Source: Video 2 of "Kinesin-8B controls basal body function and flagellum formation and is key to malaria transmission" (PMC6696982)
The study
The authors examine the location and function of the motor protein kinesin-8B in the rodent malaria parasite P. berghei, using gene deletion, electron microscopy and live imaging. They focus on male gametocytes, which, once activated, replicate their DNA and produce flagellated male gametes within about 10–15 min.

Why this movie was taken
It is part of the live description of where the protein is during male gamete development. It shows one living male gametocyte at about 3–4 min after activation in ookinete medium. Kinesin-8B carries GFP at its C terminus, expressed from its own locus (green); there is no gene deletion or drug. Blue is DNA, stained with Hoechst according to the matching figure. Single merged panel, Zeiss Axio Imager M2 fluorescence microscope, 63x oil objective, one frame every 5 s, 10 frames covering about 50 s. No clock is printed. The white scale bar is 5 µm according to the matching figure.

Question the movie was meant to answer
Where is kinesin-8B–GFP in the cell relative to the DNA, and does its distribution change over this short period?

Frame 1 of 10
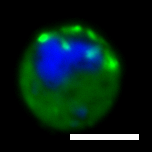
This male gametocyte is the sexual precursor that, once activated, normally replicates its genome three times in about 8 min inside a persistent nuclear envelope. In other work, one organising centre gives rise within 1-2 min to two tetrads of cytoplasmic basal bodies, each tetrad linked across the envelope to a spindle pole [PMC8789139]. The basal bodies template eight axonemes, built directly in the cytoplasm without intraflagellar transport, and each leaves with a haploid genome as a flagellated gamete. The movie asks whether kinesin-8B, a microtubule motor, sides with the spindle or with the flagellar machinery, and whether it moves within a minute.

At 3-4 min the cell is still round, about 7.5 µm across, with no emerging flagella. Its DNA forms one large, lobed, off-centre mass, consistent with replication under way without nuclear division, though one frame cannot show ploidy. Kinesin-8B-GFP fills the cytoplasm diffusely, is weak over most of the DNA, and concentrates in about six foci and short streaks. These form two clusters. In one, the brightest flank focus, the focus in the DNA cleft and the longer streak under the cell surface point back to a common spot; in the other, the opposite flank focus, the shorter surface streak and a focus overlapping the DNA do the same. Two radiating clusters suit two basal-body tetrads with very short axonemes, but without a basal-body or tubulin marker that identity is inferred.

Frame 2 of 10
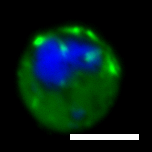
Over these 5 s, kinesin-8B-GFP keeps its diffuse cytoplasmic pool and the same six or so concentrations in two clusters. Unbound protein could diffuse across much of a 7.5 µm cell in seconds, so spots that persist suggest kinesin-8B is held on structures, though individual molecules may still exchange. The DNA and cleft focus shift by only about 0.15-0.25 µm, but the two flank foci move 0.3-0.4 µm and end about 0.35 µm farther apart. Drift of the whole cell cannot separate them, so the clusters are already spreading or extending, unless the cell is changing tilt.

The focus on the flank opposite the brightest one now reads as a narrower streak along the cell surface, and the one in the DNA cleft has a fainter extension reaching deeper between the lobes, while its tail still runs back toward the brightest flank focus. These shapes would suit short axonemes radiating from a shared group of basal bodies, but tilt or focus could produce them too. Weak spots also appear at the far DNA edge and in the peripheral cytoplasm, possibly brought into focus. The DNA mass stays undivided.

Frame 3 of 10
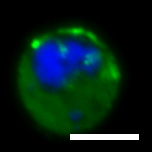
Kinesin-8B stays on the same set of structures for another 5 s, so these look like stable binding sites fed from the cytoplasmic pool. Their shapes are changing, though. The brightest focus is now compact and round, with a dimmer tail that runs along the nuclear edge and meets the tail of the cleft focus, so the two look like arms of one V. The two streaks over the top of the nucleus nearly join into one arc, although their dim far ends lead back to different clusters. Arms with a bright outer end and a shared inner origin would suit axonemes growing out from grouped basal bodies, with kinesin-8B densest at the growing end.

The two flank foci sit about 0.4 µm farther apart again, while the cleft focus and DNA hardly move. Neither drift nor jitter explains two steps in the same sense; slight rolling of the cell could, though the V itself is also opening, its two outer ends lying farther apart along the arms. The focus over the DNA has broken into a small dot and haze, and the weak peripheral spot is gone, both possibly through a focus change. The DNA clefts look sharper, but the mass remains joined.

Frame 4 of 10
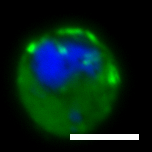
Kinesin-8B remains on the same two clusters, and their flank arms keep extending. Each flank focus slides about 0.4 µm along the cell surface, in opposite senses around the rim, away from the paired streaks capping the nucleus, while the DNA and cleft focus move less than 0.1 µm. In-plane rotation cannot explain opposite movement, though a tilt combined with a focus change remains possible. The dimmer tail behind the brightest focus still reaches the point it shares with the cleft tail, so the distance along both arms grows from about 2.3 to 2.6 µm rather than the whole V moving as a unit. That favours lengthening axonemes, with the basal-body clusters themselves perhaps also being drawn apart around the nucleus by linked spindle poles.

The longer capping streak has lost its bright bead and is more evenly labelled, so kinesin-8B signal is redistributed along it; its outer end hardly moves. The cleft focus is brighter and more compact, its tail pointing toward the shared origin near the surface. The DNA stays joined, its underside more indented.

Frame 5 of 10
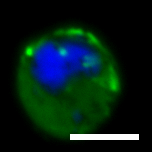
The two outermost kinesin-8B foci keep moving apart around the cell rim, adding about 0.3 µm between them while the nucleus and cleft focus shift together by only about 0.1-0.15 µm. Separation in the same sense over four intervals favours directed movement over jitter, though slow tilting of the cell still cannot be excluded.

Both moving foci look alike: a bright leading end with a fainter streak trailing back toward an origin shared with other arms of the same cluster. On one flank that streak has lengthened from about 1.5 to 1.8 µm; on the other it is simply easier to see. Axonemes growing at the bright end would fit, because the P. berghei kinesin-8B motor domain drives plus-end-directed motility in vitro [PMC9669022] and could collect there. In other work the basal-body protein SAS4 lies at the centre of four kinesin-8B foci [PMC9098390], which also places basal bodies at the shared origin rather than at the outer ends.

The cleft focus has become round, but a faint tail still links it to the origin. The signal over the DNA is more diffuse, possibly a focus effect. The longer cap streak is uneven again.

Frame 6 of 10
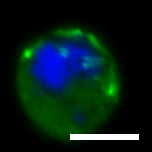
The two outermost kinesin-8B foci keep travelling around the rim away from the nuclear cap, one by about 0.2 µm and the other by about 0.45 µm, while the DNA moves about 0.1 µm. The straight-line distance between them grows little only because they are passing the cell's widest part. A fifth interval in the same sense strengthens the case for directed extension, although the faster focus also moves slightly inward from the rim, so some tilting remains possible.

That focus is compact and bright, and its dimmer trail still reaches back toward the other arms of its cluster, now over about 2 µm. A lengthening trail with a bright front suits an axoneme growing with the motor gathered near its tip. The movement, about 0.04-0.09 µm/s, brackets the 0.041 µm/s at which the P. berghei kinesin-8B motor domain glides microtubules in vitro [PMC9669022], but similar speed does not prove that the motor drives it.

Kinesin-8B in the DNA cleft now forms a short bar with a thin tail back to its cluster, and the signal over the DNA resolves into two dots with dimmer tails leading toward the opposite cluster. These are probably neighbouring young axonemes lying over or under the nucleus. The DNA remains joined, with fainter DNA appearing beneath the cap streaks.

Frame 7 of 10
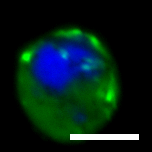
Both outermost kinesin-8B structures continue around the rim away from the nuclear cap, by about 0.4 µm on the flank with the longer streak and 0.2 µm on the other, while the nucleus stays nearly in place. A sixth interval in the same sense makes directed extension more likely than jitter, though some tilt of the cell is still possible.

The faster focus now leads a sharper, tapering streak of about 2.2 µm, longer than 5 s ago. On the other side the flank and cleft arms together lengthen from about 3.0 to 3.3 µm, still joined at one point. Arms stretching in different directions from the same origin are hard to explain by carrying a finished structure along, and point to growing axonemes. A weak patch inward of the faster focus and another farther along the rim could be additional filaments or out-of-focus signal.

Kinesin-8B over the DNA still forms two dots, one now brighter, with dim tails converging toward the longer-streak cluster, and the cleft bar persists. Their persistence makes real neighbouring axonemes more likely than passing haze, probably lying above or below the nucleus. The DNA remains one joined mass.

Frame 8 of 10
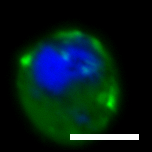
Both flank structures keep advancing around the rim: the longer-streak one moves about 0.45 µm and the opposite focus about 0.3 µm, against roughly 0.15 µm of nuclear drift, so each still moves on its own. Unequal movement argues against a single steady tilt as the whole explanation, though not against local focus changes.

The faster structure's bright part is shorter, about 1.5 µm, but a much dimmer trail still runs back along the rim toward its cluster, about 2.2 µm behind the tip. The rear has therefore dimmed rather than clearly moved up, and the frame does not show a finished axoneme being carried along. Kinesin-8B concentrating toward the advancing end of a growing axoneme remains the simpler reading.

Over the DNA, one dot gives way to a thin line beside the remaining dot, and both point back to that same cluster, suggesting young axonemes crossing the nucleus. The cap streaks dim together with most other structures, probably through focus or overall signal. The shorter one's tail extends toward its cluster as the cluster moves away. The DNA stays joined, with more faint DNA beneath the cap.

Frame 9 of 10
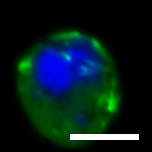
The two flank arms keep extending at unequal rates. The focus on the shorter-streak side moves about 0.35 µm around the rim while the nucleus shifts only 0.1-0.2 µm; the faster structure on the opposite flank slows to about 0.2 µm, part of it shared drift. Unequal rates suit axonemes extending independently better than steady rolling of the cell. The first focus also broadens and dims, so it may be leaving the focal plane or splitting into neighbouring tips. The slower one thickens and nearly merges with its inner neighbour, and a small bead lies on the thin trail linking it to its cluster, evidence that the trail is still there.

In the DNA cleft, kinesin-8B sharpens into a bright bar about 0.9 µm long with its bright end deep between the lobes. A thin tail continues from the bar to the origin shared with the flank arm, so the whole arm is nearly 2 µm long and the bar is only its bright outer part; sharper focus or more bound motor explains the brightening.

One cap streak brightens again, arguing against bleaching or lasting motor loss there. The structures over the DNA remain short streaks tapering toward their cluster. The DNA stays joined.

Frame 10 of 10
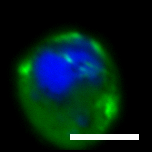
Both outermost kinesin-8B foci advance again around the rim, each by about 0.3 µm, against roughly 0.1 µm of drift shared with the nucleus. Behind each bright end a thin, dim trail still reaches the origin of its cluster, so the bright part about 1.5 µm long on the faster side is the outer portion of an arm of about 2.4 µm, not a free-moving axoneme. The cleft arm now reads as a continuous thin line of about 2.1 µm with a bright bar at its deep end, meeting the flank arm at a clear V.

Over the DNA, two or three short streaks fan out from the opposite cluster. Young axonemes crossing above or below the nucleus are likely, because they trace back to the same origin as the surface streaks, though spindle microtubules cannot be excluded without a tubulin marker.

Across these 45 s, kinesin-8B keeps a cytoplasmic pool and two clusters around an undivided nucleus, while the arms roughly double in length and the clusters move apart. That favours basal-body tetrads separating as their axonemes grow, with kinesin-8B densest toward the outer ends; whether it drives the growth or simply collects there cannot be told here.

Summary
An activated male gametocyte copies its genome inside an intact nucleus while, as known from other work, cytoplasmic basal bodies template eight axonemes without intraflagellar transport. In this cell, at about 3–4 min, kinesin-8B–GFP is split between a diffuse cytoplasmic pool and six to eight foci and streaks around and over one undivided DNA mass. These form two clusters of three or more arms, each arm bright at its outer end and thin toward a shared origin. The layout matches two basal-body tetrads with young axonemes.

The arms lengthen from 0 to 45 s: the flank arms from about 1.0 to 1.9 µm and 1.1 to 2.4 µm, the cleft arm from 1.0 to 2.1 µm, or roughly 0.02–0.03 µm/s each. The two origins also move apart, from about 3.7 to 5.5 µm, so the flank foci travel about 2.6–3.2 µm in all, about 2–2.5 µm of it relative to the nucleus. Growth of 1–2 µm/min is of the right order for axonemes averaging 13.6 µm in cells fixed at 15 min [PMC10719364]. No flagellum emerges.

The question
Mostly answered. Kinesin-8B–GFP is mainly cytoplasmic, with arms beside the nucleus, in the cleft between DNA lobes and under the cell surface (frame 1 onward). It does not fill the nucleus. The arms over the DNA (frames 6, 8 and 10) lead back to a cluster at the nuclear edge, so they probably lie above or below it, but widefield imaging cannot exclude some nuclear protein.

The distribution changes in layout more than in kind: both clusters persist while their arms extend and they separate (compare frames 1, 3, 6 and 10). The cytoplasmic signal dims by about a third, which could be bleaching, focus or recruitment. The pattern favours flagellar machinery over spindle, but no basal-body or tubulin marker proves it, and the movie does not show what kinesin-8B does.

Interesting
1. Kinesin-8B is brightest at the outer, advancing end of each arm (frames 3–10). In other work SAS4 sits at the centre of four kinesin-8B foci [PMC9098390], and the P. berghei motor domain is plus-end directed at about 0.04 µm/s [PMC9669022], so it may gather at growing plus ends. Lengthening is fairly certain, its cause is not, and tilt may contribute. Fast 3D imaging with SAS4 and tubulin markers, with and without kinesin-8B, would test this.

2. The cell lengthens from about 7.7 to 8.6 µm, and its outline becomes angular near a flank focus (frames 6 and 8). Growing axonemes may be pushing the surface. Confidence is low to moderate, because flattening or rolling could do the same. A membrane marker in 3D, with and without microtubule inhibitors, would separate these.

3. A faint Hoechst patch persists in the cytoplasm far from the nucleus. It may be mitochondrial or apicoplast DNA. The patch is clear, its identity a guess; organelle markers or DNA FISH would identify it.

